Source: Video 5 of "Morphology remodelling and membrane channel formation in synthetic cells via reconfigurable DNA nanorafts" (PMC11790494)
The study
The authors attach flat DNA origami rafts to giant unilamellar lipid vesicles (DOPC) through cholesterol anchors. Added "unlocking" DNA strands switch the rafts from nearly square to elongated. The authors test how rafts and vesicle affect each other. There are no living cells.

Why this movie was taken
It follows one vesicle carrying rafts treated with unlocking strands and OmpF, a bacterial pore protein that passes molecules below about 600 Da. GFP (about 27 kDa, about 500 nM) is supplied outside as a probe. Left: confocal image; green is GFP, and the vesicle membrane appears yellow, probably overlaid lipid and raft dyes (not stated for this movie). Right: fluorescence intensity within the vesicle against time; the whole curve is drawn from the start and a black vertical line marks the current time. The printed clock runs from 0 to 141.18 min, about 20 s per frame; exactly when OmpF was added relative to 0 is not stated. Scale bar 5 µm.

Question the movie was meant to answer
Do the vesicle's outline and the GFP signal inside it change over time, and if so, how are they related in time?

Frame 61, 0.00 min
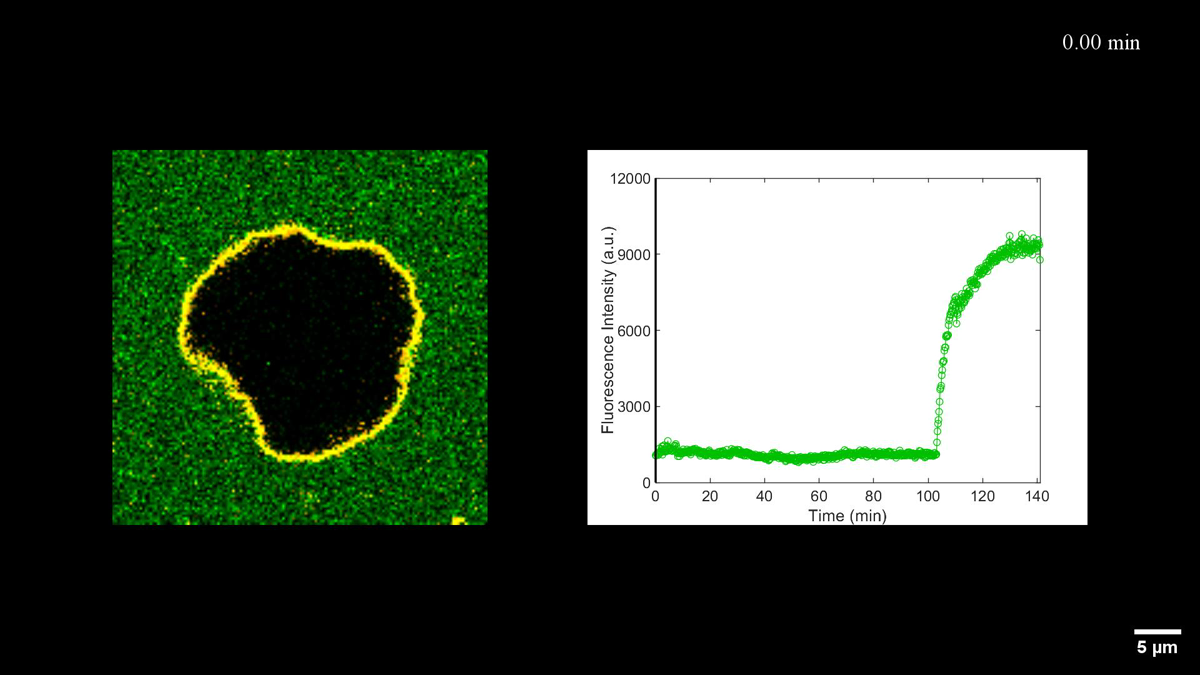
The system is a giant vesicle about 25 to 26 µm across, a closed DOPC bilayer around a watery lumen, with DNA origami rafts held on its membrane by cholesterol anchors. A fluid bilayer resists stretching but bends easily, so its shape depends on how much membrane area it has for its volume, on osmotic balance, and on anything bound to its surface. Unlocking strands elongate the rafts, which can change how they pack and bend the membrane beneath. OmpF should let ions and small solutes cross, with water following, so volume could adjust; GFP, at about 27 kDa, is far too large for that pore. GFP entry would therefore report some larger opening, and the experiment asks whether it is linked to a change in shape.

At time zero the membrane is already deformed: its outline is lobed, with inward-curving stretches, so it has more area than a sphere of its volume needs and is probably under low tension. The elongated raft coat is a likely cause: in a companion movie of the same paper, a round raft-coated vesicle deforms within about an hour of receiving unlocking strands, while one given random strands stays round. Osmotic water loss could add to it here. The barrier is still closed to GFP, since the lumen stays dark against bright surroundings; the plotted value near 1,100 a.u. is probably mostly background. The pre-drawn trace rises steeply only after about 103 min, so the images must show what the membrane does before and during that rise.

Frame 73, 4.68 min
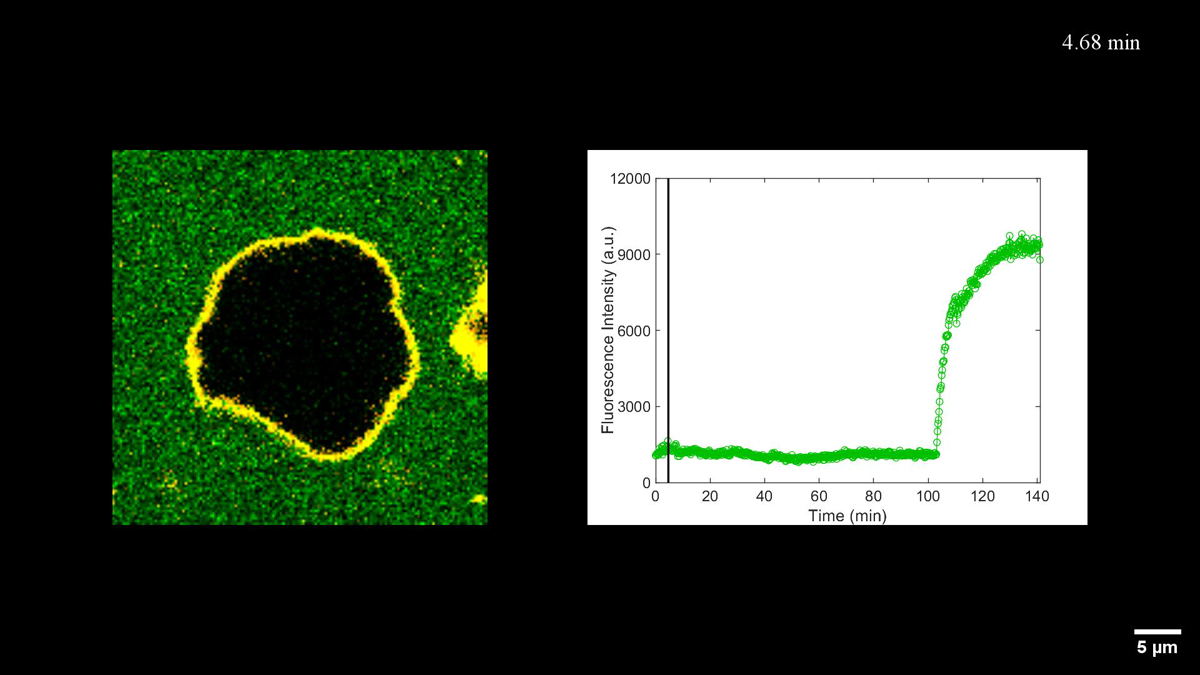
The membrane is slowly rearranging its folds while staying sealed to GFP. The dents at the top and lower flank shift round the outline in the same sense during the first minute or two, so part of the change is probably the whole vesicle turning. The outline then holds a nearly fixed five-cornered form until about 3.9 min, and by 4.68 min the top dent has largely smoothed out while the lower one persists, shallower.

Thermal undulations of a bare, slack bilayer usually flicker within seconds, so dents lasting minutes suggest that the bound rafts hold curvature or stiffen the surface, though this movie has no raft-free control. The cross-section narrows slightly, by about 4% in width, giving no sign of swelling, but a single slice cannot measure volume.

The lumen remains dark. The plotted value drifts up by a few hundred units, but the bath brightens a little over the same minutes, so this is more likely stray bath light reaching a shifting section than GFP entry.

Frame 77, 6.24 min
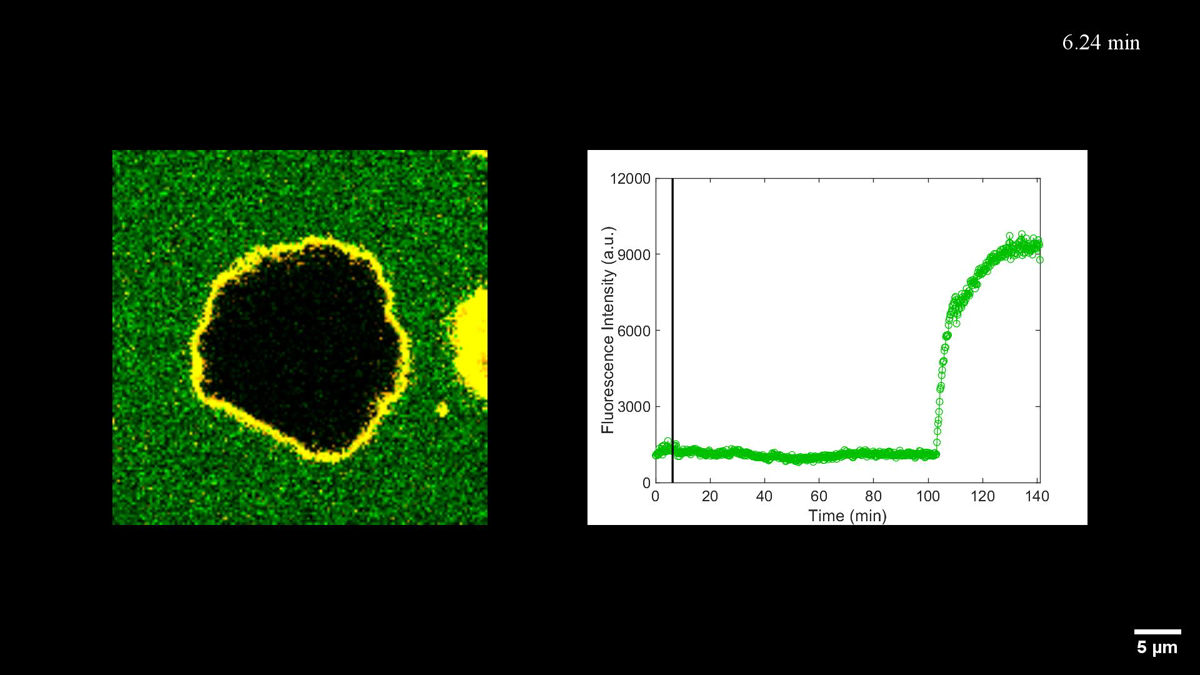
The vesicle is still sealed and slack, and its cross-section becomes modestly smaller, by about 5% in width and 3% in height. Loss of water from the lumen is an unlikely cause. In the same minutes the bath grows brighter, the lumen's faint background rises with it, and the neighbouring structure's section changes. A section drifting away from the widest part of the vesicle, where more stray bath light is collected, would do all of this at once, so I would not call it volume loss.

The five-cornered form persists while its sides are remodelled. The lower flank loses most of its inward curve and becomes nearly straight, the dent on the side facing the neighbour remains, and the opposite upper shoulder becomes uneven with a thicker membrane band. That band is probably bilayer tilted through the optical section or finely folded, though local raft crowding would look similar. Corners outlasting the changes between them fit a surface that relaxes slowly.

The lumen still looks dark and the trace is only a few hundred units above its starting level, a rise shared with the bath, so neither the narrowing nor the local remodelling gives evidence of GFP entry.

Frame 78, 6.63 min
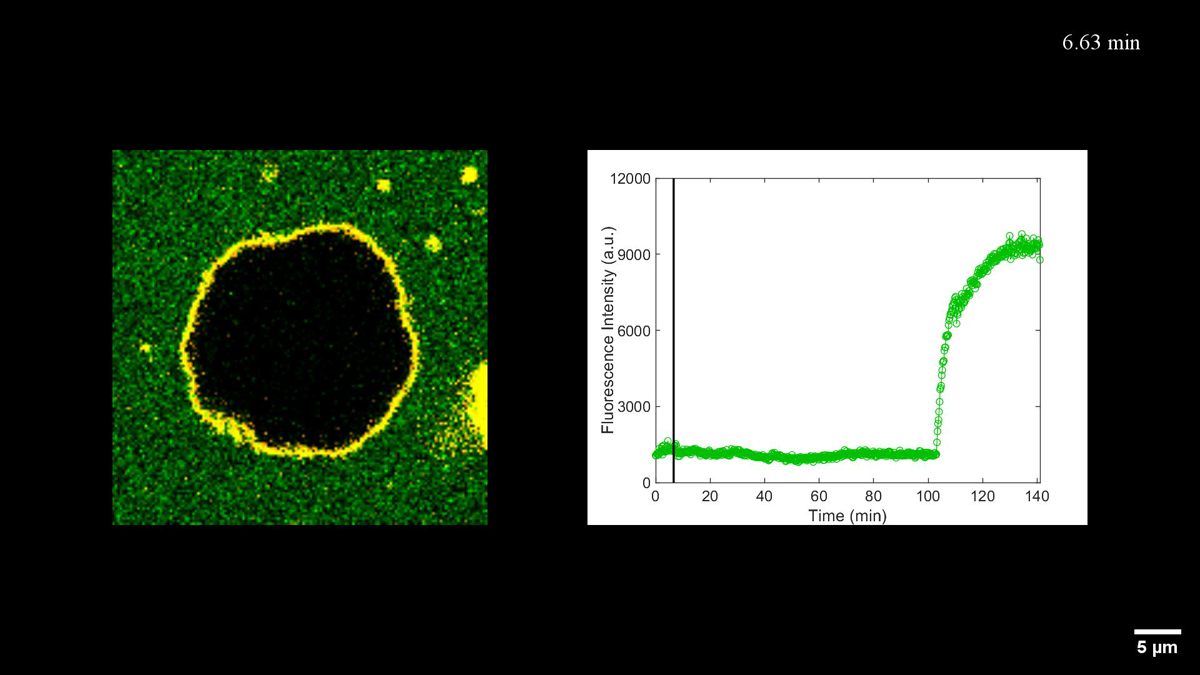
The vesicle is now being sectioned at a different height or orientation, rather than having swollen. Within about 20 s its cross-section widens from roughly 24 to 25.5 µm, undoing the earlier narrowing, and the membrane line becomes thinner and more even. In the same step the bath dims by about a fifth, the lumen's faint background falls back to its starting level, small membrane-labelled bodies appear around the vesicle and the neighbouring structure's section changes. The sample was therefore probably refocused or disturbed, perhaps by added liquid. Real swelling is possible, but at this speed it would need an abrupt osmotic step. The reversal weakens water loss as the cause of the earlier narrowing still further.

The membrane is still slack. The outline is rounder, with a shallow dent on the upper side, while the lower flank, straight before, now carries a thick, doubled band, probably folded or obliquely cut bilayer. Whether the vesicle rotated or refolded cannot be told from one step.

The lumen's return to its darkest level shows that its small earlier rise was stray bath light. GFP retained in the lumen would not vanish, so the membrane has not detectably opened.

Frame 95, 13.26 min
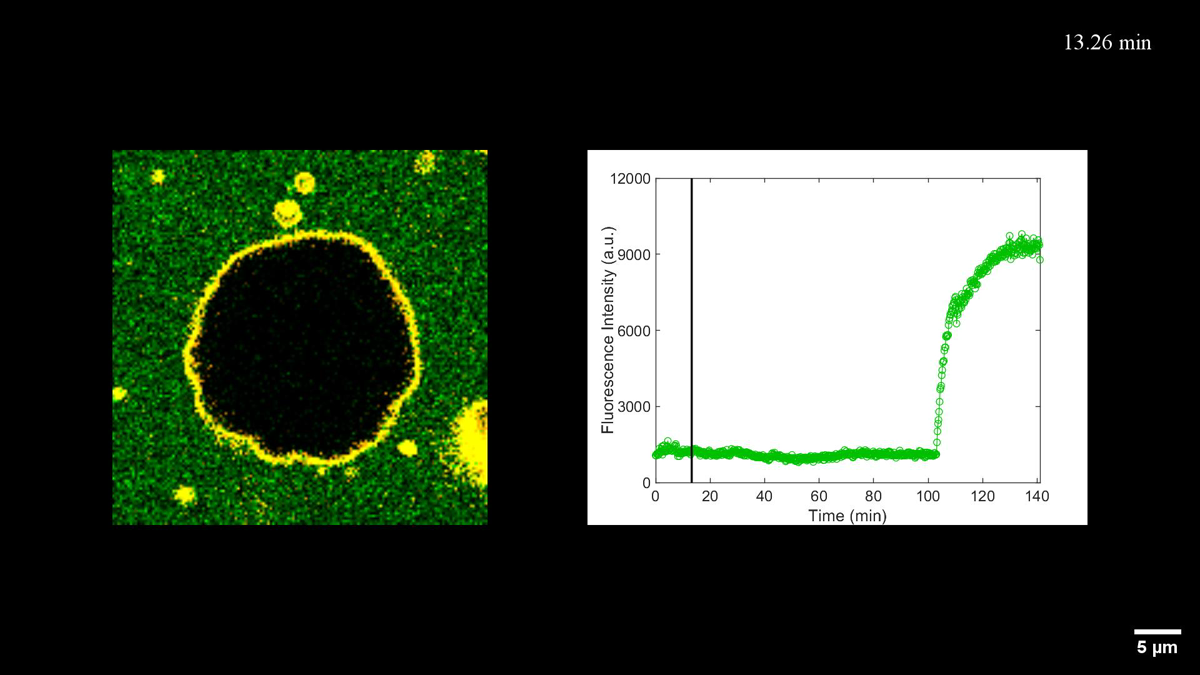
The vesicle is slowly relaxing its larger dents while remaining slack and sealed to GFP. The shallow dent on the upper side fades over several minutes and is nearly gone by 12 to 13 min. On the lower flank, the thick, doubled band thins by about 10 min, leaving a single, scalloped membrane line with small inward notches. Excess area therefore persists, but in this section it now lies mostly along the lower membrane. The bound rafts may slow the relaxation, though slow rotation could also carry folds out of the section.

The cross-section stays about 25 µm wide with similar height, so there is no sign of sustained swelling or shrinkage after the earlier jump. The small membrane-labelled bodies change position between frames, and some look hollow, so they are probably small vesicles drifting through the focal plane; none is seen budding from or fusing with this one.

The lumen stays dark and the trace sits near 1,200 a.u., so this smoothing proceeds without detectable GFP entry.

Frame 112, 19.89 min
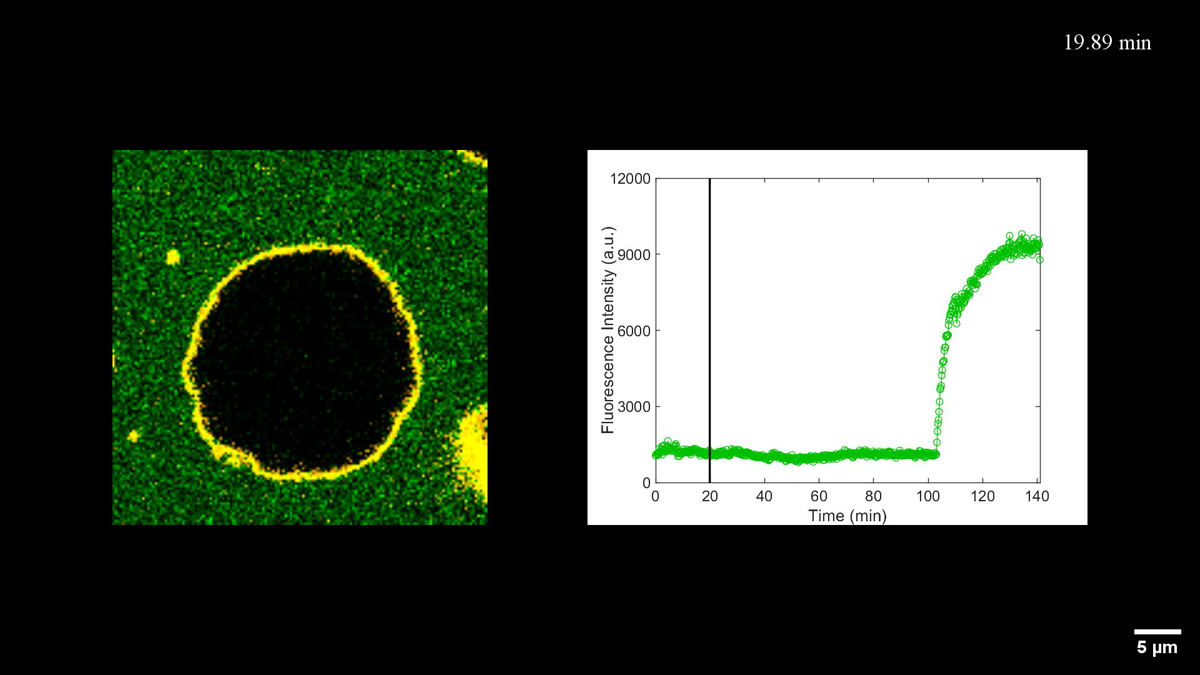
The vesicle is keeping its slack, faceted shape while its visible excess membrane becomes confined to one fold. The small notches along its base smooth into a rounded arc by about 16 min. On the adjoining lower flank, the membrane thickens into a knobbly patch that stays there until 19.89 min. That patch is probably folded or obliquely cut bilayer, and crowded rafts might help hold it, though a small attached vesicle would look similar. Its return after the earlier band thinned means that thinning was not lasting relaxation.

The blunt corners on either side keep their places around the outline, so there is little in-plane rotation, and facets lasting this long again suggest a surface that relaxes slowly. The vesicle drifts about 1.5 µm, but its section stays near 25 µm across, giving no sign of swelling. Small vesicles touch it briefly without visibly fusing.

The lumen remains dark and the trace flat near 1,200 a.u., so the fold persists without detectable GFP entry.

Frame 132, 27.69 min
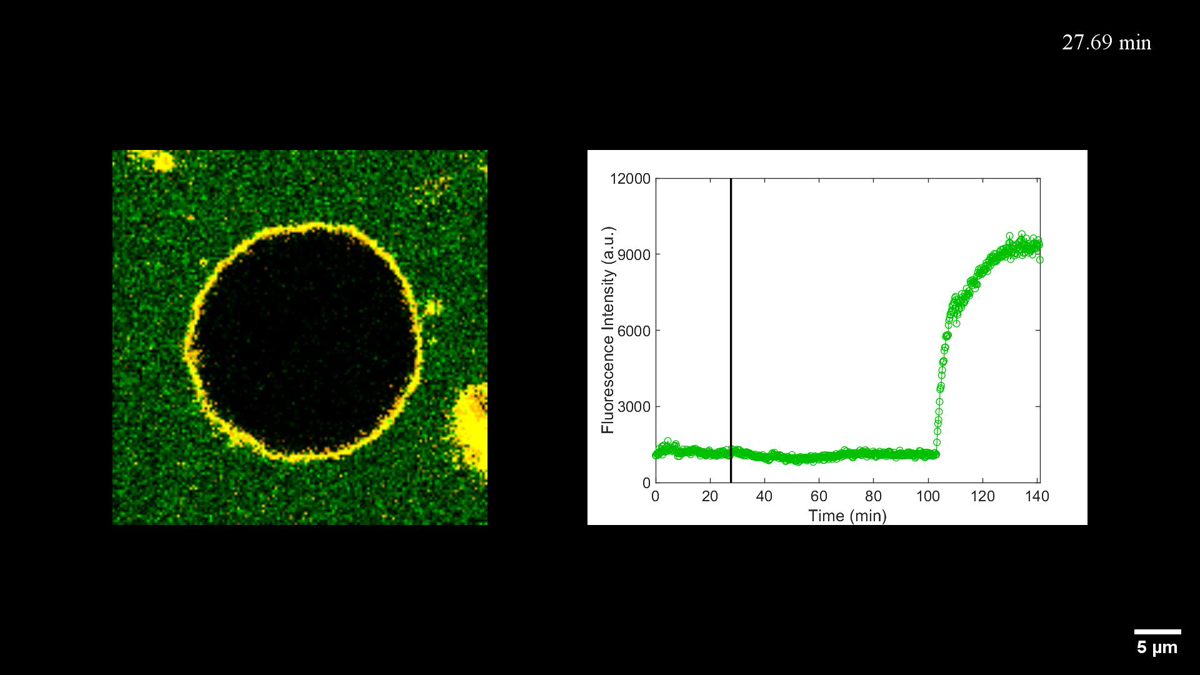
The vesicle is losing visible excess membrane and becoming rounder, yet it stays sealed to GFP. Its flatter sides bow outward mostly by 22 to 24 min. The patch on the lower flank does not relax with them: it alternates between a slight thickening, a bead and a knobbly band, is thick again at 24.57 and 27.30 min, and is still present at 27.69 min. It is therefore probably a persistent fold or an attached small vesicle rather than slack being drawn in. Blunt traces of the old corners remain, so the membrane is probably still somewhat slack.

The section is still about 25 to 26 µm across, and any gain in height is only about 1 to 2%. A small influx of water, perhaps through OmpF, could take up the slack, but the folds could also have moved out of plane. A small hollow vesicle lies beside the patch at 23.79 min, but others appear elsewhere too, so it cannot be called shed membrane.

The vesicle has drifted slowly for many minutes; at 27.69 min it and its neighbour jump back together by about 3 µm in one step, as when a stage is recentred, so the vesicle has not moved by itself. The lumen stays dark and the trace near 1,200 a.u., so this rounding occurs without detectable GFP entry.

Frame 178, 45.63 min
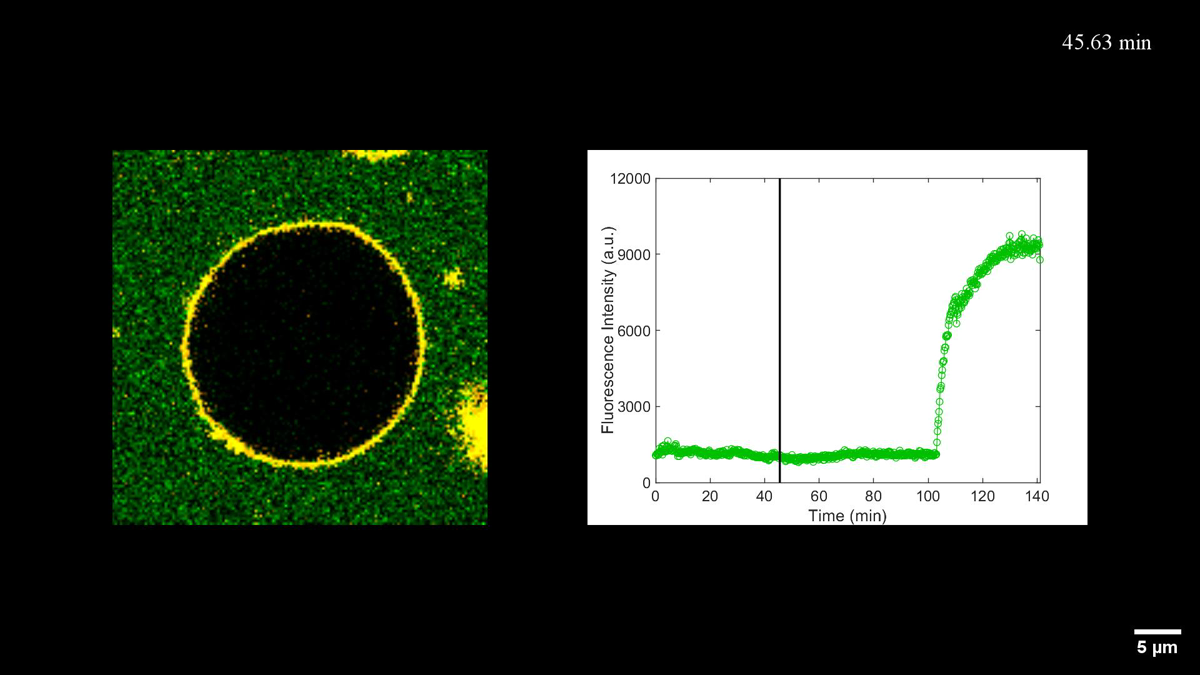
The vesicle is taking up most of its remaining visible slack, and its outline is now close to circular. The blunt corners seen at 27.69 min soften by about 40 min, and the flat upper shoulder, clear at 30.81 min, fades more slowly and is still faintly visible at 45.63 min. The rounding is probably real, because corners and flats disappear all round the outline.

The section also widens gradually by about 3% in both directions, to roughly 26 µm, mostly before 40 min. This is weaker evidence for swelling than it looks. The bath dims and the membrane line thins in step with the widening, just as they did in the abrupt refocus at 6.63 min, so most of the gain could come from the section moving toward the equator. Modest water influx, perhaps following solutes through OmpF, remains possible. A bilayer tolerates only a few percent area stretch, so any swelling probably drew mainly on stored membrane.

The patch on the lower flank varies between a bead and a knobbly thickening but keeps its place, as expected for a persistent fold or an attached small vesicle.

The lumen stays dark and the trace drifts slightly down to near 1,000 a.u., so becoming round does not by itself let GFP in.

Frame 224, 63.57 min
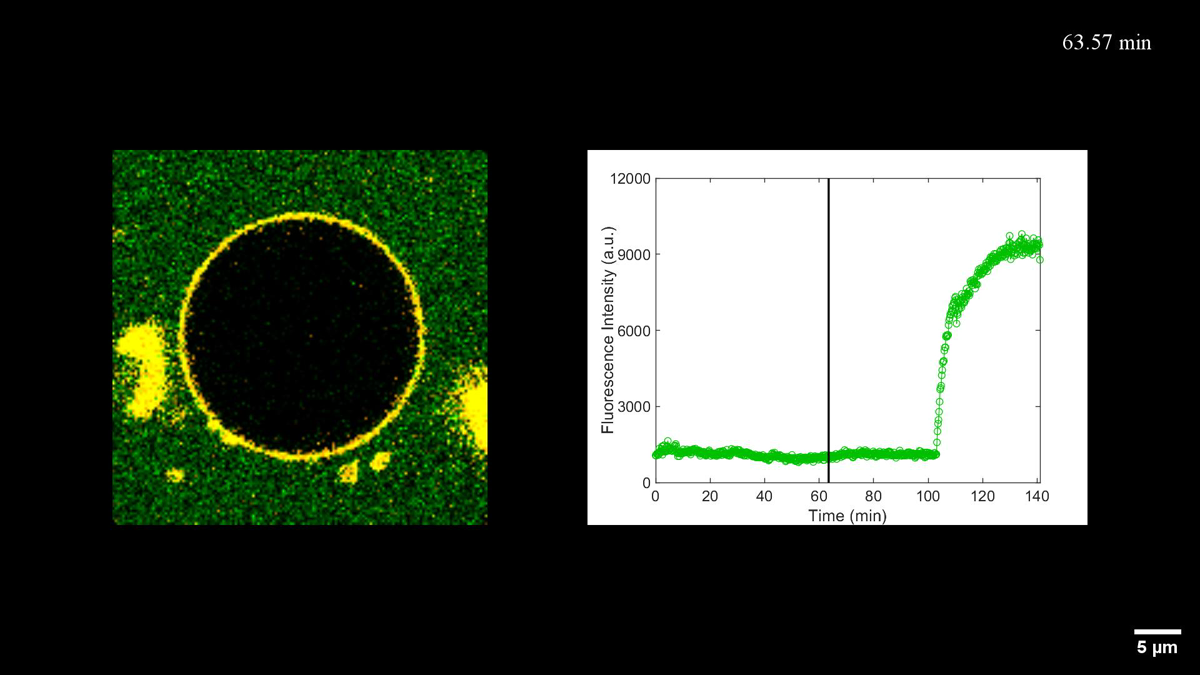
The vesicle has reached a nearly spherical shape and is now holding it, still sealed to GFP. The last faint flattening on its upper shoulder fades by about 55 min. The section peaks at about that time and stays close to 26 to 27 µm across, changing by only about 1 to 2%, so the slow widening has stopped. The bath is dimmest at the same time and then brightens a little, so this maximum may partly mark the section passing closest to the equator. A sphere encloses the most volume for its area, so any further water influx would have to stretch the bilayer or draw on hidden folds. The smooth outline fits a tauter membrane, but tension is not measured.

The lower-flank patch keeps its place, so some membrane probably remains stored or attached there. A large membrane-labelled body arrives by 57.72 min and moves down alongside the vesicle without visibly denting it or fusing.

The lumen stays dark and the trace near 1,000 a.u. The vesicle therefore stays round for many minutes without detectable GFP entry, so rounding is not itself the opening event.

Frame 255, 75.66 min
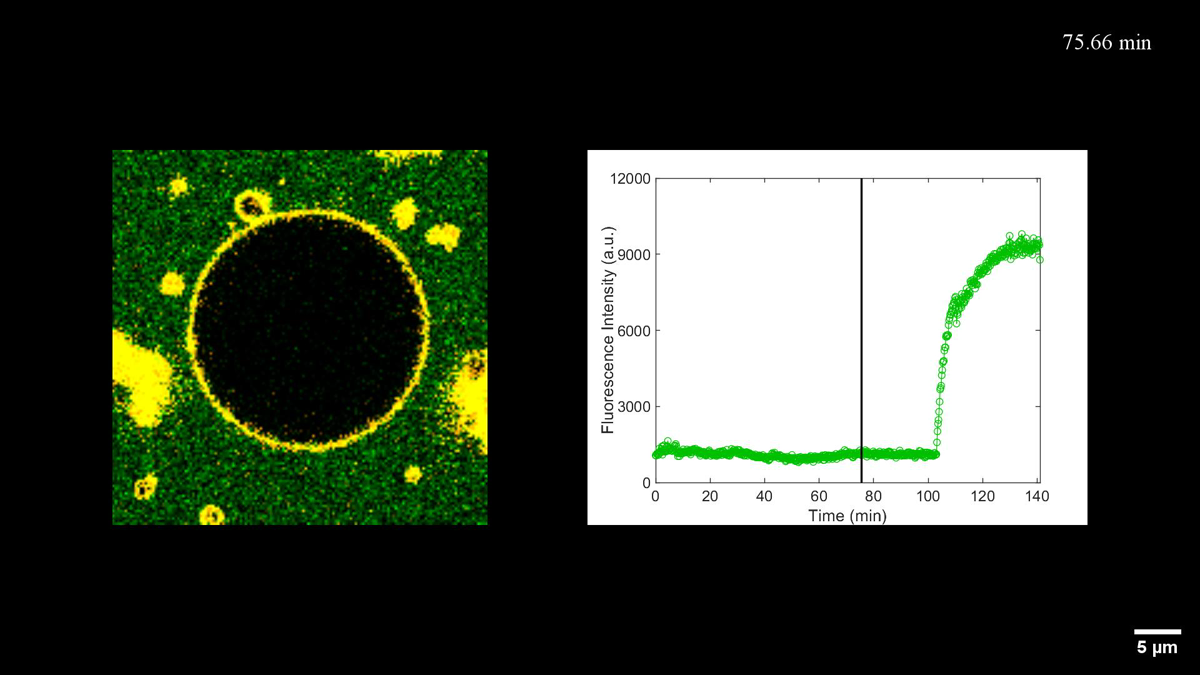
The vesicle stays spherical and sealed to GFP, while the last visible irregularity on its membrane leaves the section. The patch on the lower flank is still present at 67.47 min, is faint at 69.42 min, and is gone by 71.76 min, leaving an even outline. If that membrane had been drawn in to accommodate swelling, the section should have widened. Instead it narrows by about 2% in both directions, to about 25.5 µm, so a shift of the section off the equator or rotation of the vesicle is more likely. Slight water loss, or detachment of a small vesicle, remains possible, but no detachment is seen.

The large membrane-labelled body touches the vesicle's side around 67 min, then separates, leaving no dent and no sign of fusion. A small hollow vesicle rests against the upper shoulder at 75.66 min.

The lumen remains dark. The trace rises only from about 1,000 to 1,150 a.u., within its earlier baseline range, so these contacts did not detectably let GFP in.

